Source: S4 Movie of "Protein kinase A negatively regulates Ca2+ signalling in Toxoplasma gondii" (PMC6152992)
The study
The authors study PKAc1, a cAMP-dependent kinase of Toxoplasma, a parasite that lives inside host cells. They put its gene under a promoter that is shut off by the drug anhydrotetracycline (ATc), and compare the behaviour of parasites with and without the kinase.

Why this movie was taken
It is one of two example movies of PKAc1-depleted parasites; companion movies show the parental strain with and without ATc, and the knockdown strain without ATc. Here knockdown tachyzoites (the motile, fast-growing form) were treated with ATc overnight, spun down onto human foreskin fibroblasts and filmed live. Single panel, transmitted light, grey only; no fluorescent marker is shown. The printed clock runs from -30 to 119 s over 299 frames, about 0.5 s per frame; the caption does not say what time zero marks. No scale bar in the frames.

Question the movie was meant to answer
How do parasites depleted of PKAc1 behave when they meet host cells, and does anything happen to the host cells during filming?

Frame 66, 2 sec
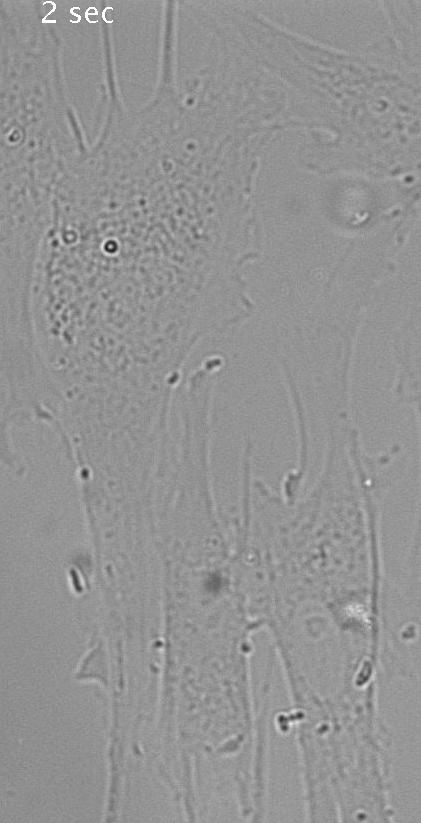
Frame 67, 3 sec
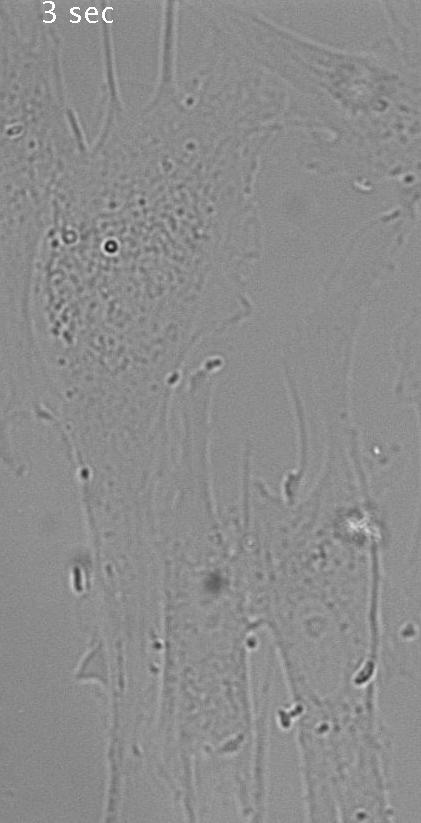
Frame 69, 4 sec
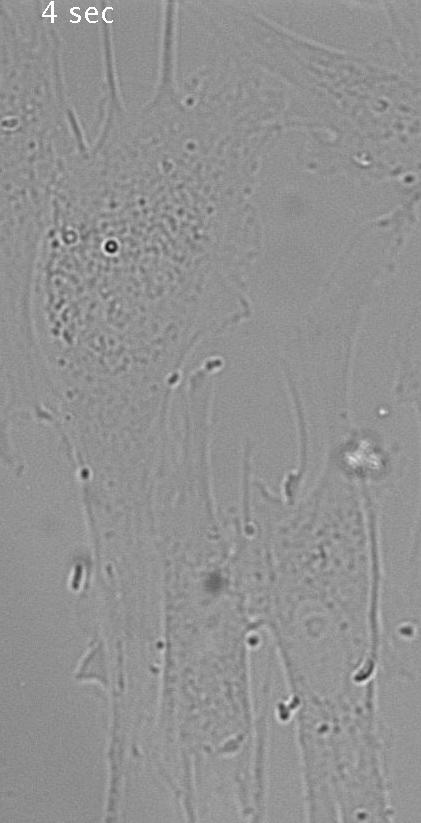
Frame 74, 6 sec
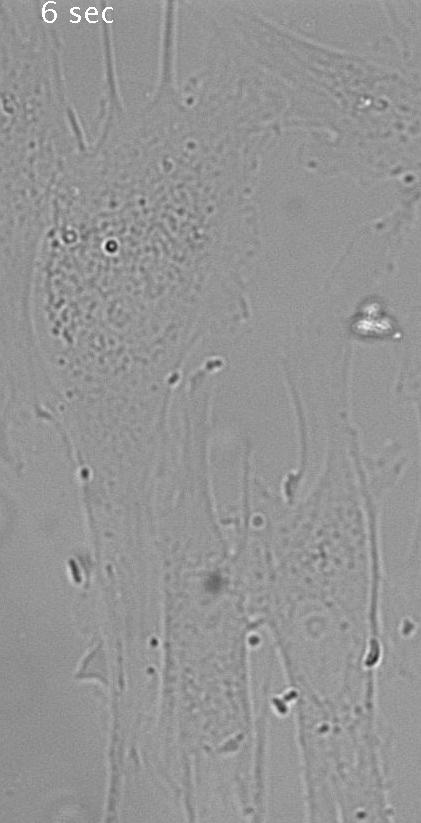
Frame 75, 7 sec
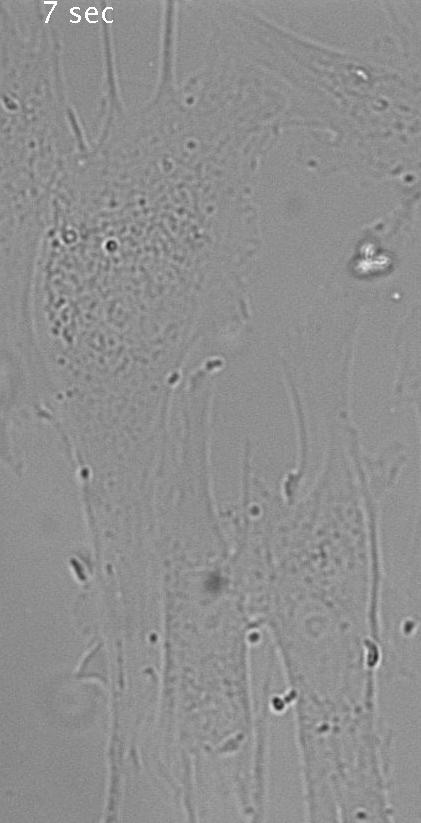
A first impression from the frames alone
Very quick probable entry runs straight on into movement inside the host, more like wounding passage than settling in a vacuole. Seen: the upright outline shrinks from 7 s, is a small dark dot at 8 s, and by 12 s an elongated body lies displaced among the granules, against the flow. Disturbance of the nearby granules follows by about 16 s. Established: Toxoplasma entry usually takes tens of seconds or less and normally ends with an immobile parasite in a vacuole. Inference: forward movement did not stop when the rear disappeared. The parasite may therefore never have sealed a vacuole, or may have breached it or the plasma membrane at once, as in the cell traversal described for related malaria sporozoites. One event cannot show that the speed is abnormal.

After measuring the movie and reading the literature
One parasite glides on after entering cell
In one event out of three examined, a Toxoplasma parasite lacking the kinase PKAc1 seemed to slip into a human cell and glide on for about one and a half body lengths in roughly seven seconds before stopping, while the host cell was already starting to shrink; why is untested.

Two limits come first. Nothing in this movie marks inside, vacuole, membrane breach or calcium, so cause and wounding are untested. And the immediate run was seen in 1 of 3 scoreable knockdown movies, so it is not the rule for the mutant.

Toxoplasma normally glides up to a cell, squeezes in within tens of seconds and stops. The first reader suggested that one parasite lacking PKAc1 did not stop, and so may have wounded and crossed the cell. The movement holds for that event.

The parasite glides over a large fibroblast, stands upright for about 10 s, then shrinks to a dot and loses its bright outline at 7-9 s. Frames are stored in duplicate pairs, so real sampling is 1 s. From 9 s its rear moves steadily from y about 246 to about 286 px by 17 s, read by eye, while the body is about 24 px long. That is about 1.6 body lengths with no pause at the entry site. Drift is 1-2 px, and granules ahead are still until about 12 s, then creep 1-3 px per 2 s, so the movement is the parasite's own, but not 'against the flow'. It halts at 16-20 s and is then carried by the collapsing cell. Host disturbance begins at about 11-13 s on the left side, overlapping the run; this timing is weak, good to about 2 s, and the neighbour cell also changes.

In controls S2 and S3 (2 of 2) the parasite stays at the entry site. S5 and S6, also knockdown, pause for tens of seconds before moving. Entry is not unusually quick: the authors measured about 5-37 s for single invasions, with no strain difference.

Fig 3Ci uses this movie, marking invasion end at 10 s and later movement from 27 s; the text speaks of 'reactivated' motility. It does not report travel between 10 and 16 s. That detail is all that is left as new.

The likeliest explanation is the paper's own mechanism acting without a gap: motility is not switched off promptly. A missing or torn vacuole is possible, since host disturbance starts within seconds, but population data on junctions, evacuoles and membrane-lined vacuoles argue against a general sealing defect. PLP-1 dependence is not decisive, because perforin-like proteins also serve traversal in malaria parasites (established knowledge). Malaria sporozoites can cross cells wrapped in host membrane, so movement does not prove a missing vacuole. A membrane marker with an impermeant dye, at higher frame rate over many entries, would decide.

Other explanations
1. Wounding passage without a sealed vacuole, or immediate breach (the reader's view): about 20%; untested. For: continuous run; host disturbance starts about 2-4 s after the rear is lost, faster than the shortest exit time stated (about 30 s). Against: RON4 junctions, evacuoles, invasion time and tdTomato-lined vacuoles are normal in the knockdown population, and S6 shows an intact membrane ring for about 100 s. PLP-1 dependence does not by itself exclude it, because malaria perforin-like proteins also serve traversal (established knowledge; inference).
2. Slid under or along the thin cell rather than inside: about 12%. For: single-plane transmitted light, no marker. Against: it disappears end-on at one point, reappears among granules at low contrast and moves with the collapsing cytoplasm.
3. Entry not complete until about 12-16 s, the body being drawn forward with its junction: about 8%. Against: the rear goes more than a full body length past the entry point.
4. Ordinary variation in post-entry settling, also possible with the kinase: about 4%. Against: S2 moves about a third of a body length and S3 no more than about 0.4, but that is only 2 events.
5. Tipping from upright to flat, drift or bulk flow: about 1%; displacement too large, drift 1-2 px.

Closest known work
Nearest: PMC6152992 (source, opened): same strain and same movie; reports failure to lower calcium and early movement/exit, described as reactivation after invasion. Left as new: only that in this 1 event the parasite kept moving straight after the labelled end of invasion, before its first pause.
PMC2963283 (opened; short abstract): malaria sporozoites move through hepatocytes wrapped in host membrane, distinct from wounding traversal; same idea of entry that does not stop, different parasite, with membrane markers.
PMC5101828 (opened in part): normal tachyzoites enter a nascent vacuole through static or capped junctions; myosin A mutants differ; no post-entry gliding found in passages read.
PMC8809380 (abstract only): cAMP through PKAc1 inhibits motility.
PMC11321763 (abstract only): SPARK regulates PKA and PKG stability.
PMC8247013 (abstract only): review of the switch from traversal to productive invasion in malaria sporozoites.
One more paper on PKA, PKG and egress was searched for by title and did not come up in this index, so the search is incomplete.

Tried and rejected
Drift, splice and duplicate-frame checks (duplicate pairs halve the time resolution; no splice). Bulk host flow as the cause (rejected). Tipping over (rejected by displacement). Abnormally quick entry (rejected by S3A Fig). 'Against the flow' (rejected). Host disturbance radiating from the parasite (earliest at the left side, not a clear wave; neighbour cell not a clean control). Repeat in S5 and S6 (negative, they pause first). S9 was examined too sparsely to score the 0-20 s after entry. S1, S7, S8 and S10-S12 were not opened (five-movie limit).

